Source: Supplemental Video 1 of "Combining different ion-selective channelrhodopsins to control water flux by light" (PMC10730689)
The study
The authors express the water channel aquaporin 1 (AQP1) in Xenopus laevis oocytes, alone or with light-gated ion channels, and ask whether water movement across the cell membrane can be manipulated through osmotic gradients. An oocyte has a cell membrane and, outside it, a vitelline membrane.

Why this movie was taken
It is a preliminary test of AQP1 alone, with no light-gated channels. Two whole oocytes are filmed side by side in one field. The right one was injected with 5 ng of AQP1 cRNA; the left one is the control, injected with water. Both were kept in ND96 buffer at 16 °C for 2 days, then filmed in hypertonic buffer (2x ND96, 192 mM NaCl). Images are greyscale, from a Leica DMi8 microscope; oocytes look dark on a light background, and no fluorescent marker is described for this movie. The movie covers 2 min of real time, played 28 times faster. No clock is printed. Scale bar 1000 µm.

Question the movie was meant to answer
Does the outline or appearance of each oocyte change over time in hypertonic buffer, and does this differ between the AQP1 and control oocytes?

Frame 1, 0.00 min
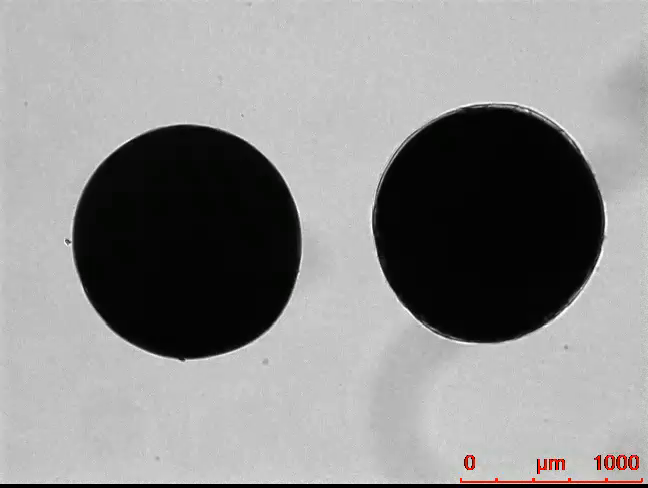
Each Xenopus oocyte is a single yolk-filled cell, here about 1.3 mm across and too opaque to transmit light, so only its outline can report on volume. The cell membrane encloses the cytoplasm, and outside it lies the vitelline membrane, a fibrous glycoprotein coat that passes water and salts freely and so bears no osmotic gradient. Native oocyte membrane is known to be unusually poor at passing water, which makes the cell a good host for testing AQP1, a tetrameric channel whose pores conduct water but not ions. Doubling ND96 roughly doubles external osmolarity, so water is drawn out of both cells; the experiment asks whether AQP1 lets it leave much faster.

The control oocyte is still smooth and taut, with its vitelline membrane indistinguishable from the cell edge. The AQP1 oocyte, similar in overall size, already shows a thin translucent rim between its dark body and a fine outer line, clearest along its upper flanks and lower side, and its dark edge is slightly uneven. The cell surface is probably beginning to pull away from the vitelline membrane as water leaves, exposure having perhaps begun before filming. A single frame cannot exclude a pre-existing gap or edge refraction.

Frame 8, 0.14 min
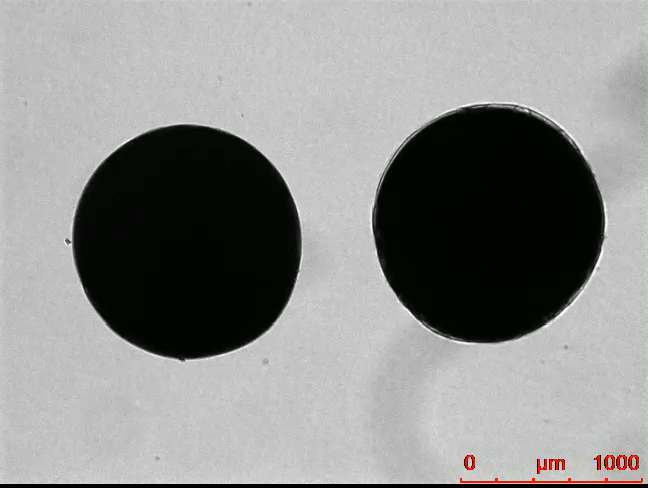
Neither oocyte changes its outline measurably over these 8 seconds. The control stays smooth, and the AQP1 cell keeps its slightly uneven edge and the same thin rim beneath the vitelline membrane, no wider than at the start.

This does not mean that water has stopped moving. With the water permeability usually reported for AQP1-expressing oocytes, and a gradient of about 200 mOsm, the cell should lose only a few percent of its volume in this time. Because radius changes as the cube root of volume, its surface would retreat by several micrometres, about the limit of what can be seen here. The control, with permeability typically ten-fold lower or more, should shrink far less.

The picture is also nearly frozen by video compression, background included, so even a retreat of that size might not have been drawn. The steady rim therefore says little about what the cell is doing. A pre-existing gap or steady refraction at the edge remains possible, and progressive widening would be the stronger evidence for water loss.

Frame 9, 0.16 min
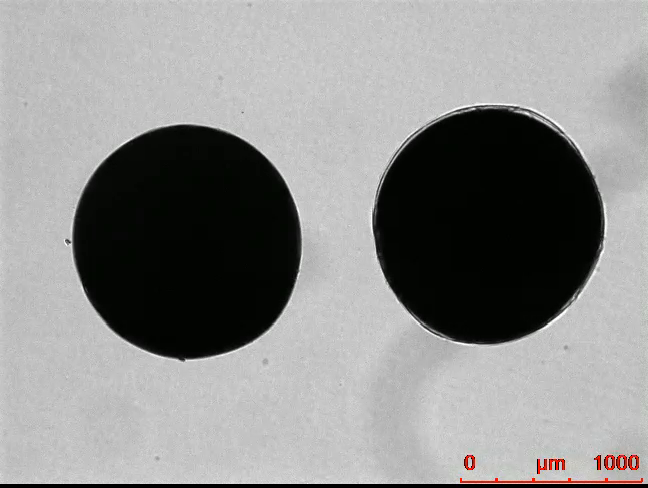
The AQP1 oocyte is shrinking away from its vitelline membrane while cell and coat shift together. Its dark body is about 7 µm narrower in mean diameter (0.6%), whereas the coat keeps its size, so the mean gap between them grows by about 3 µm. The rim clears along both upper flanks and on the lower flank away from the control. The cell has also moved about 8 µm, and the coat about 6 µm, toward the lower side, while the control stays in place, so the stage did not move.

The whole picture, background included, is redrawn here after being nearly frozen, so the change probably built up over about 9 seconds and need not be a sudden slip. Spread over that time, the surface has retreated by about 3 to 4 µm, roughly what efflux through AQP1 should produce, although part of the change comes from dark patches clearing near the top. The joint shift may be settling or rolling on the dish as water leaves, or a nudge from a local current. Narrowing of the body with an unchanged coat argues against edge refraction. The control keeps its size and smooth edge.

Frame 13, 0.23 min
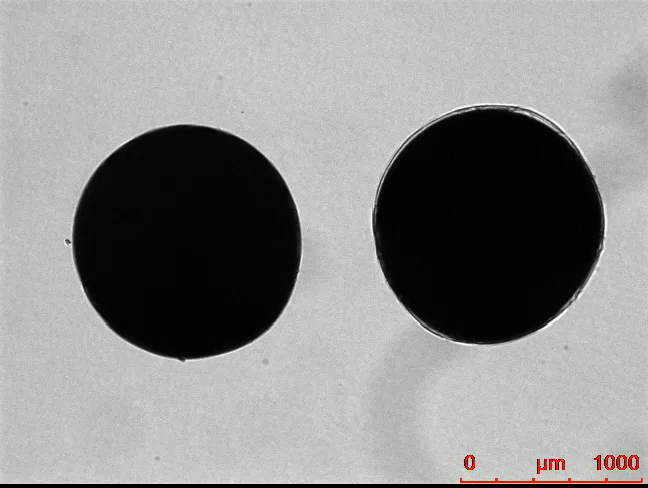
Neither oocyte changes visibly over these 4 seconds. The AQP1 cell stays in its new position, and the rim beneath its vitelline membrane keeps the same width and the same slightly uneven inner edge, so the clearer view of the gap has persisted without widening further. The control remains smooth, with no separation between cell and coat.

This pause is still compatible with water leaving through AQP1. At the permeability assumed earlier, the surface would retreat by only about 1 to 3 µm in this time, less than can be seen here, and compression can hold the outline still between redraws. So the interval neither supports nor weakens the idea of AQP1-driven shrinkage, and it does not show that the cell's shift toward its lower side has ended. A longer comparison is needed.

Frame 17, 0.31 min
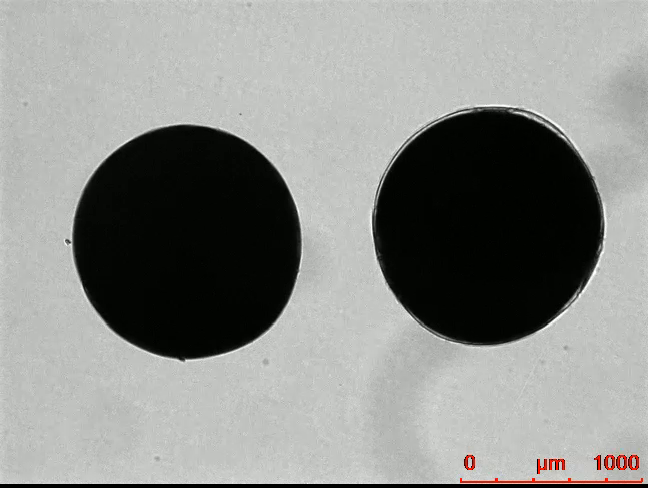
The AQP1 oocyte keeps losing volume inside its vitelline membrane. Its body is about 3 to 4 µm narrower in mean diameter than at the previous look, while the coat narrows by only about 1 µm. The gap opens by a few micrometres around much of the cell, on the lower side and both lateral edges, and clears in the pocket on the upper flank facing away from the control, where the coat already stood off as a slight shoulder. Cell and coat also shift together again, by about 6 µm toward the lower side. The control keeps its place and its smooth, tight edge.

A gap that grows on several sides at once fits water leaving through AQP1, because the salt-permeable coat is not drawn in osmotically and becomes too large for the cell. The retreat, nearly 2 µm in radius, is modest and below the roughly 3 to 7 µm expected for about 9 seconds between redraws of the image. The uneven width probably also reflects contacts with the coat and slack redistributing as the pair shifts or rolls.

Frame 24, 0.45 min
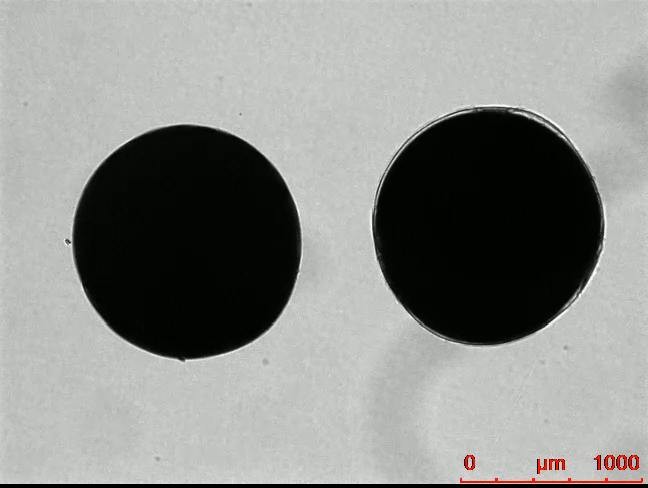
Neither oocyte changes visibly over these 8 seconds. The AQP1 cell rests where its last shift left it, and the pocket beneath the vitelline membrane on the flank away from the control persists without widening. The control keeps its smooth outline, with no gap opening under its coat.

The separation is therefore stable, but the standstill does not show that the cell releases from its coat in jumps. Whole-picture redraws at 0.16 and 0.31 min, with a nearly still image between them, suggest that compression holds the outline for about 9 seconds at a time. At the permeability assumed earlier, the surface should have drawn back by about 3 to 6 µm here, so steady efflux through AQP1 could be hidden. Some volume loss could also go into cell height, which a silhouette does not show. The body has so far narrowed by about 10 µm in diameter, less than 1%, so shrinkage is real but not dramatic.

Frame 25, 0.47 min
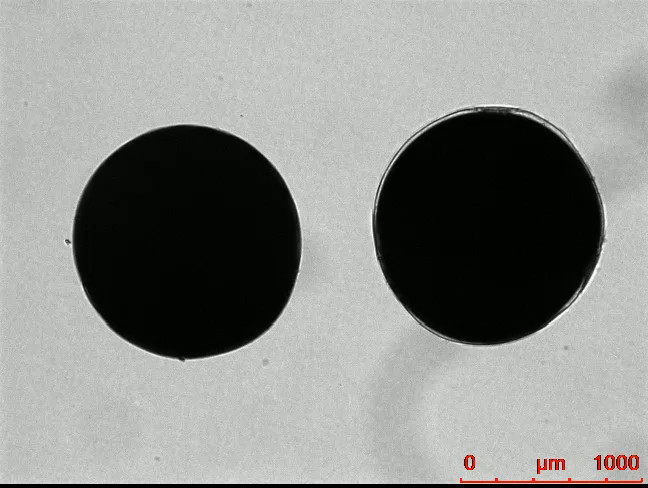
The AQP1 oocyte is withdrawing further from its vitelline membrane, consistent with water leaving through AQP1. The gap grows mainly over the top and the upper flank facing the control, where the dark cell surface draws in by about 3 to 4 µm. It grows little on the flank away from the control. The body narrows by nearly 3 µm in mean diameter while the coat keeps its size and nearly its place, so this is mainly cell and coat separating, not a joint shift. The control remains smooth, with no gap.

The visible changes at 0.16, 0.31 and now 0.47 min are about 9 seconds apart, probably because video compression holds the outline between refreshes. Spread over 9 seconds, the mean retreat of between 1 and 2 µm is several-fold less than the permeability assumed earlier would give. Efflux may already be slowing, especially if the cell met the hypertonic buffer before filming. Dark patches still bridge cell and coat at the top, so the gap is uneven, perhaps because the cell stays attached or the coat is wrinkled there.

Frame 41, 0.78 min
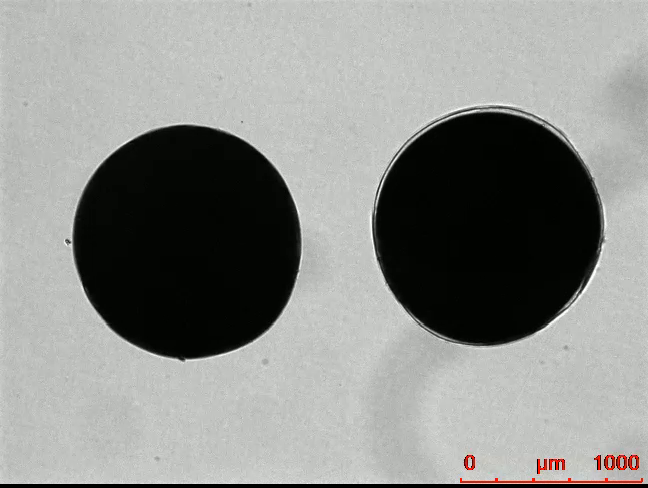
The AQP1 oocyte keeps pulling away from its vitelline membrane, the expected result of water leaving through AQP1 while the salt-permeable coat nearly keeps its size. At the top, where dark patches still bridged the cell surface and coat, there is now a continuous clear space, about 5 µm wider on average than before. The gap along both upper flanks has also become smoother and more crescent-shaped. The bridges had probably been places where the shrinking cell still touched or adhered to its coat, or where the coat was wrinkled.

The gap hardly changes at the sides and bottom, and cell and coat both sit a few micrometres lower, so part of the crescent reflects displacement inside the slack coat. Still, the dark body is about 4 µm narrower in mean diameter while the coat has lost less than 1 µm, which favours real shrinkage. The retreat of about 2 µm in 19 seconds is well below the 7 to 14 µm expected at the permeability assumed earlier, so efflux is slower than that value predicts. The control stays smooth, with no visible gap, as expected for low native water permeability.

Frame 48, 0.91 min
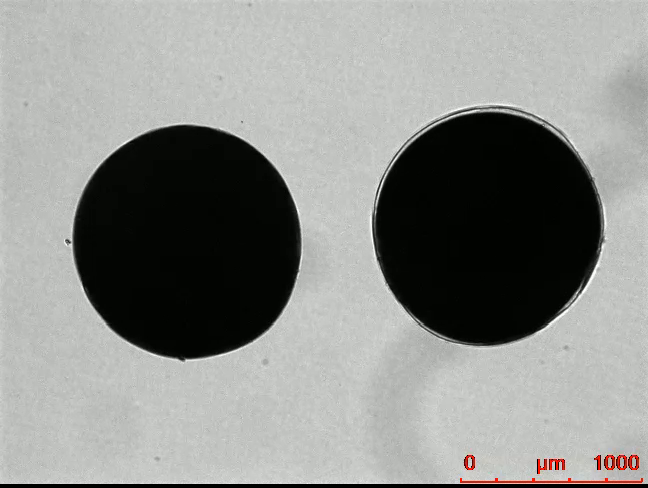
Neither oocyte changes visibly over these 8 seconds. The AQP1 cell keeps the same crescent of clear space beneath its vitelline membrane, widest over the upper flanks, and the control stays smooth with no gap. The interval falls within one of the roughly 9-second spells when compression seems to hold the outline, so the standstill says little about water flow. The expected retreat of about 3 to 6 µm would in any case be only about one pixel.

The AQP1 cell is unlikely to have stopped because it reached osmotic balance. Doubling external osmolarity should eventually remove close to half of its osmotically active water. Even if yolk makes much of the volume inactive, the radius should fall by several tens of micrometres, more than the body has visibly lost. The driving force therefore probably persists, and efflux through AQP1 is probably continuing unseen. If so, the gap should be wider when the outline next updates.

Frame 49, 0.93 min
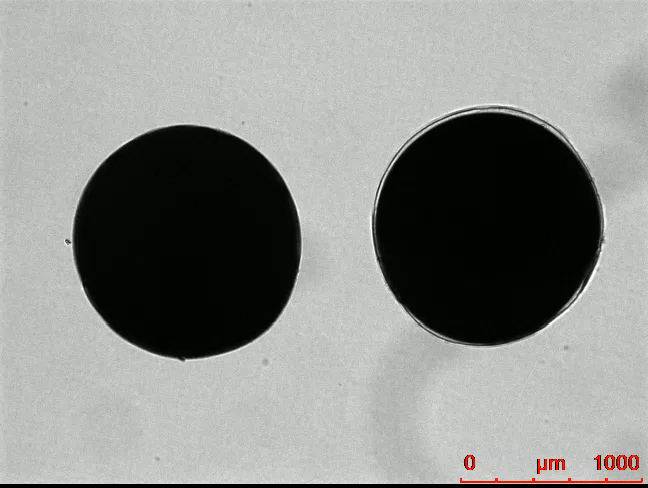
The AQP1 oocyte has drawn back very slightly further inside its vitelline membrane, as predicted if water is still leaving through AQP1. Its body is about 1 µm narrower in mean diameter, and the crescent along the upper flank facing the control is wider by a micrometre at most. Cell and coat also sit about 1 µm lower together, and the gaps on the lower flanks are essentially unchanged. The change probably represents the roughly 9 seconds since the last outline update, not a jump within this second.

One such step is only weak support, but it continues the narrowing seen since the start, now about 18 µm in all. Around the lower side the gap still ends abruptly where cell and coat meet, probably at remaining contacts or folds. The control's image was refreshed too, and its outline stays smooth. Averaged round its edge, its diameter has fallen by only about 2 to 3 µm since filming began, consistent with much lower water permeability.

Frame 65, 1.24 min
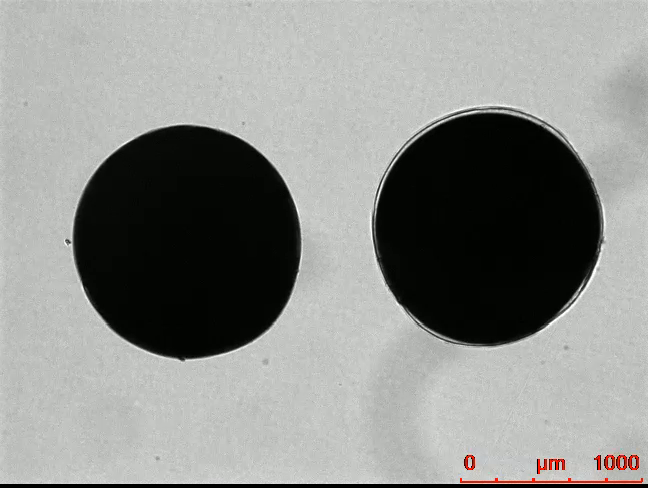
The AQP1 oocyte continues to lose volume, slowly, over these 19 seconds. Its body narrows by about 2.5 µm in mean diameter, and its vitelline membrane now narrows too, by between 1 and 2 µm, so the mean gap hardly grows. The pocket on the lower side and on the lower flank away from the control opens by 2 to 3 µm, while the crescent over the top and away flank loses about 1 µm. This happens because the coat settles about 3 µm toward the lower side, further than the cell does.

The lower pocket alone would therefore not prove shrinkage, but the narrower body supports it. The retreat, a little over 1 µm, is far below the 7 to 14 µm expected earlier. The assumed permeability may be too high for this cell, or efflux may be slowing as the cytoplasm concentrates and the gradient falls. Loss of cell height, hidden in a silhouette, could also account for some of the shortfall. The control narrows by about 1 µm, with no gap under its coat, so the two cells now differ less in rate than they did at first.

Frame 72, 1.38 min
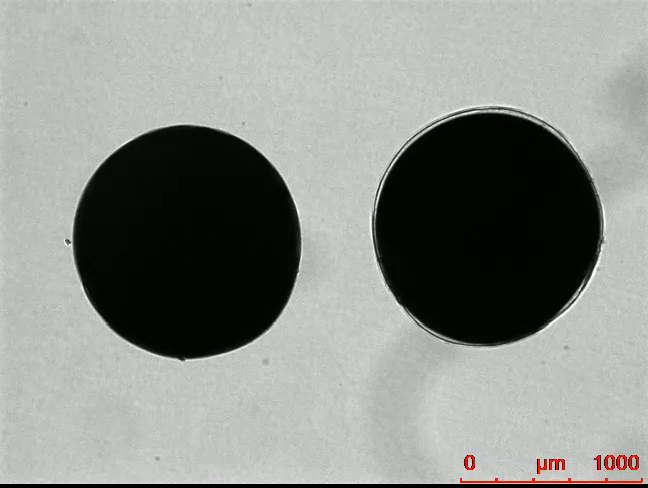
Neither oocyte changes visibly over these 8 seconds. The AQP1 cell keeps the same narrow gap on its lower flanks, ending at the same dark contact points with the vitelline membrane, and the same crescent over the upper side. Its body, its coat and the control all keep their sizes to within a fraction of a micrometre.

The interval falls within one of the roughly 9-second spells when compression seems to hold the outline, so it cannot show whether efflux through AQP1 continues. At the slow rate of the preceding interval the surface would retreat by only about half a micrometre, too little to see by eye. The contact points show no sign of giving way here. They probably mark places where the cell touches or adheres to its coat, or where the coat is folded, and they would keep the gap uneven even if water leaves across the whole surface.

The control stays smooth and unseparated.

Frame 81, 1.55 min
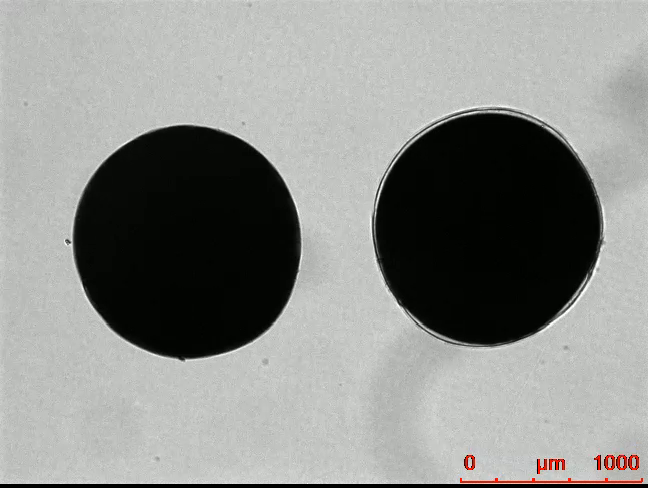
The AQP1 oocyte is still losing a little volume while it loosens and settles inside its vitelline membrane. Over these 10 seconds its body narrows by about 2.4 µm in mean diameter, against less than 1 µm for the control. The spaces on both lower flanks widen by about 2 to 3 µm. On the flank away from the control the cell edge and coat now separate as two lines further up. Over the top, the coat sits about 4 µm lower and the crescent beneath it is about 2 µm thinner. The change arrives partly at 1.40 min and partly at 1.55 min, when the image is redrawn, so it probably represents more than these 10 seconds.

The coat itself narrows by about 2 µm and moves down further than the cell, so the lower spaces open largely because the slack coat is settling or being drawn in around the cell. The body's own narrowing is the better evidence that water is still leaving, slowly, through AQP1. The cell still meets its coat at several points, which would keep the gap uneven.

The control remains smooth, with no separation.

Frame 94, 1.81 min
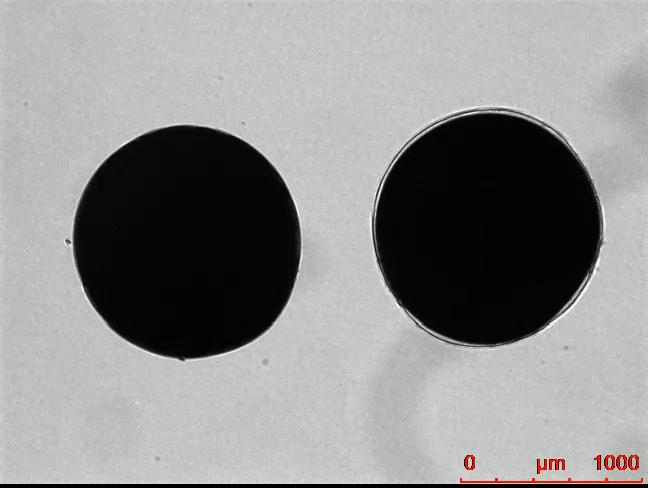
The AQP1 oocyte retreats very little over these 16 seconds. Its body narrows by about 1 µm in mean diameter, all of it appearing when the outline updates near 1.7 min. The vitelline membrane narrows by nearly as much, so the mean gap does not grow. The gaps on the lower flanks widen by a micrometre at most, the crescent along the upper flank facing the control keeps its width, and the coat settles about 1 µm more.

Because only one outline update falls in this interval, the change probably represents about 9 seconds. That is a retreat of roughly 0.05 µm per second, about a quarter of the average over the first 50 seconds. The permeability I assumed predicts several tens of micrometres of retreat since filming began, against the 12 µm or so reached. That value was therefore probably too high for this cell, although efflux may also be slowing as the cytoplasm concentrates, or volume may be lost partly as unseen height.

The body does not regain width, so there is no sign of water re-entering. The control narrows by about 0.7 µm and stays smooth, with its coat closely applied.

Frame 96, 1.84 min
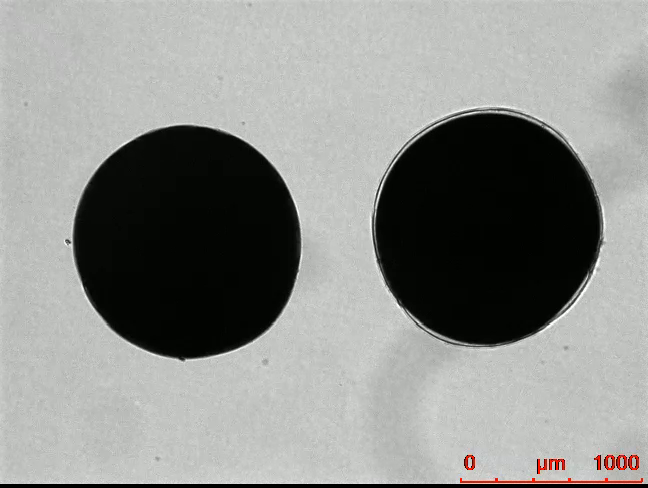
Neither oocyte changes visibly over these 2 seconds. The AQP1 cell keeps the same crescent of space beneath its vitelline membrane and the same narrow gaps on the lower flanks, while the control stays smooth with its coat closely applied.

Even at the permeability assumed earlier, which now seems too high, the AQP1 cell's surface would retreat by only about 1 to 2 µm in this time, and at its recent pace by about a tenth of a micrometre. The standstill therefore cannot tell continued slow efflux through AQP1 from efflux that has nearly stopped. The gap is not refilling, so the AQP1 cell has not regained a visible amount of volume. A steady gap is not a good gauge of water loss here, however, because the coat has itself been narrowing slightly with the cell since about 0.8 min. The control's unchanged edge still fits low native water permeability, although a very small loss under a closely fitting coat would go unnoticed in so short a time.

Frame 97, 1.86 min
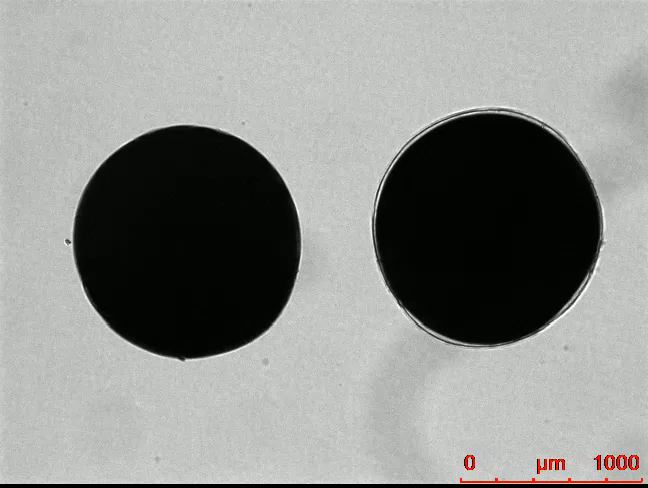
The AQP1 oocyte is probably still losing water slowly, but the step is at the limit of what can be resolved. Its body narrows by about 1 µm in mean diameter, and its vitelline membrane by slightly less. The coat sinks about 1 µm over the upper side, so the crescent there is no wider and may be slightly thinner, while the gaps on the lower side and lower flank facing the control open by 1 to 2 µm.

This moment fits the roughly 9-second image refresh, and the surrounding background sharpens too, so the small difference probably represents several seconds of change. It matches the size of the preceding steps, which favours continued slow efflux through AQP1 over a merely crisper picture of the same edge. The standstill I noted at 1.84 min therefore carries little information about water flow.

The control was refreshed as well and narrows by only about 0.3 µm. Its outline stays smooth and without a gap, as expected if its membrane passes little water.

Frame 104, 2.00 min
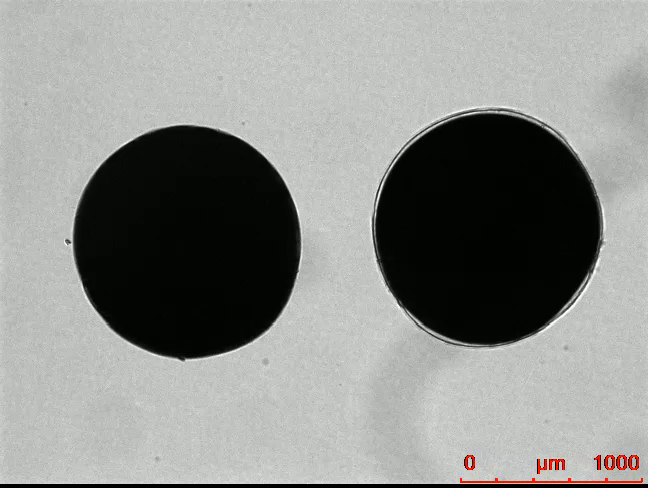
Neither oocyte changes visibly over these last 8 seconds. The AQP1 cell keeps the crescent of space beneath its vitelline membrane and the narrow gaps on its lower flanks, and the control stays smooth with its coat closely applied. The interval fits within one image-refresh period, so slow water loss could go unseen, and the standstill does not show that efflux has ended.

Over the whole 2 minutes, the AQP1 cell has narrowed by about 25 µm in mean diameter (2%, or about 6% of volume if it stays spherical), two-thirds of it in the first 50 seconds, and has separated further from its coat. The control narrowed by about 5 µm (0.4%, just over 1% of volume) and never separated. That difference is what water leaving through AQP1 down the osmotic gradient would produce. The later slowing may reflect a falling gradient, but shrinkage in unseen height is also possible. The gap stopped growing partly because the coat narrowed too. With one cell of each kind and a rim already present at the start, the movie supports AQP1-driven water loss but gives only an apparent rate.

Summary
Each oocyte is a single cell inside a salt-permeable vitelline membrane. Doubling external osmolarity draws water across the cell membrane, and AQP1 should speed its exit, leaving the coat slack around a smaller cell. The AQP1 oocyte already had a thin rim beneath its coat at 0.00 min, probably because it had met the hypertonic buffer before filming. The body narrowed and the gap grew at 0.16, 0.31 and 0.47 min, and by 0.62 min the last dark bridges at the top had cleared into a continuous crescent. From then on the body kept narrowing more slowly, by about 1 µm in diameter every 9 seconds, to the end. Image refresh about every 9 seconds makes this retreat look stepwise. Overall the dark body lost about 25 µm in mean diameter (2%). Its coat lost about 8 µm, mostly after 0.8 min, so the mean gap levelled off near 21 µm although the cell was still shrinking. The control stayed smooth and closely coated, and narrowed by about 5 µm (0.4%).

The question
Yes: the AQP1 oocyte changed visibly and the control did not. The AQP1 cell drew away from its vitelline membrane, as the frames at 0.00, 0.31, 0.91 and 2.00 min show together, while the control kept a tight edge in all of them. If both stay spherical, the AQP1 cell lost about 6% of its volume and the control just over 1%. The companion movie in hypotonic buffer supports an osmotic cause. There the AQP1 oocyte swelled by nearly 40 µm in about 20 seconds and later burst, the control widened by only about 2 µm, and neither had a rim. The answer remains partial: there is one cell of each kind per movie, the rim predates filming, and cell height is hidden, so permeability cannot be measured reliably.

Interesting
First, separation is uneven, and the gap still ends at dark contact points on the lower flanks. Cell surface and coat may adhere locally, or the cell may simply rest against its coat. I am moderately sure of the pattern, unsure of the cause. A labelled plasma membrane and coat, imaged confocally, would distinguish these.

Second, the coat's top edge sinks by about 24 µm and its lower edge descends by about 21 µm, while the control stays put. Most of this is therefore cell and coat settling or rolling together. The coat's small narrowing, mostly after 0.8 min, may be elastic recoil, or the shrinking cell may pull it in at its contacts. Confidence is moderate for the shift and low for the cause of the narrowing; side-view imaging, or beads fixed to the coat, would test it.

Third, the AQP1 cell's radius fell by about 0.2 µm per second over the first 50 seconds and only about 0.06 later, against about 0.02 for the control throughout. Full osmotic balance should require more shrinkage. Published AQP1 oocytes have a channel-dependent permeability near 0.002 cm/s (PMC7339978); applied to a membrane area nine times that of a smooth sphere (PMC12783978), this would predict about 0.6 µm per second. The shortfall may mean that the fast phase preceded filming, that this cell carries less AQP1, that solute builds up near the membrane, or that height loss is hidden. Confidence is moderate at best. Longer uncompressed recordings with fast perfusion from before the buffer change, several AQP1 doses and a pore blocker would test it.

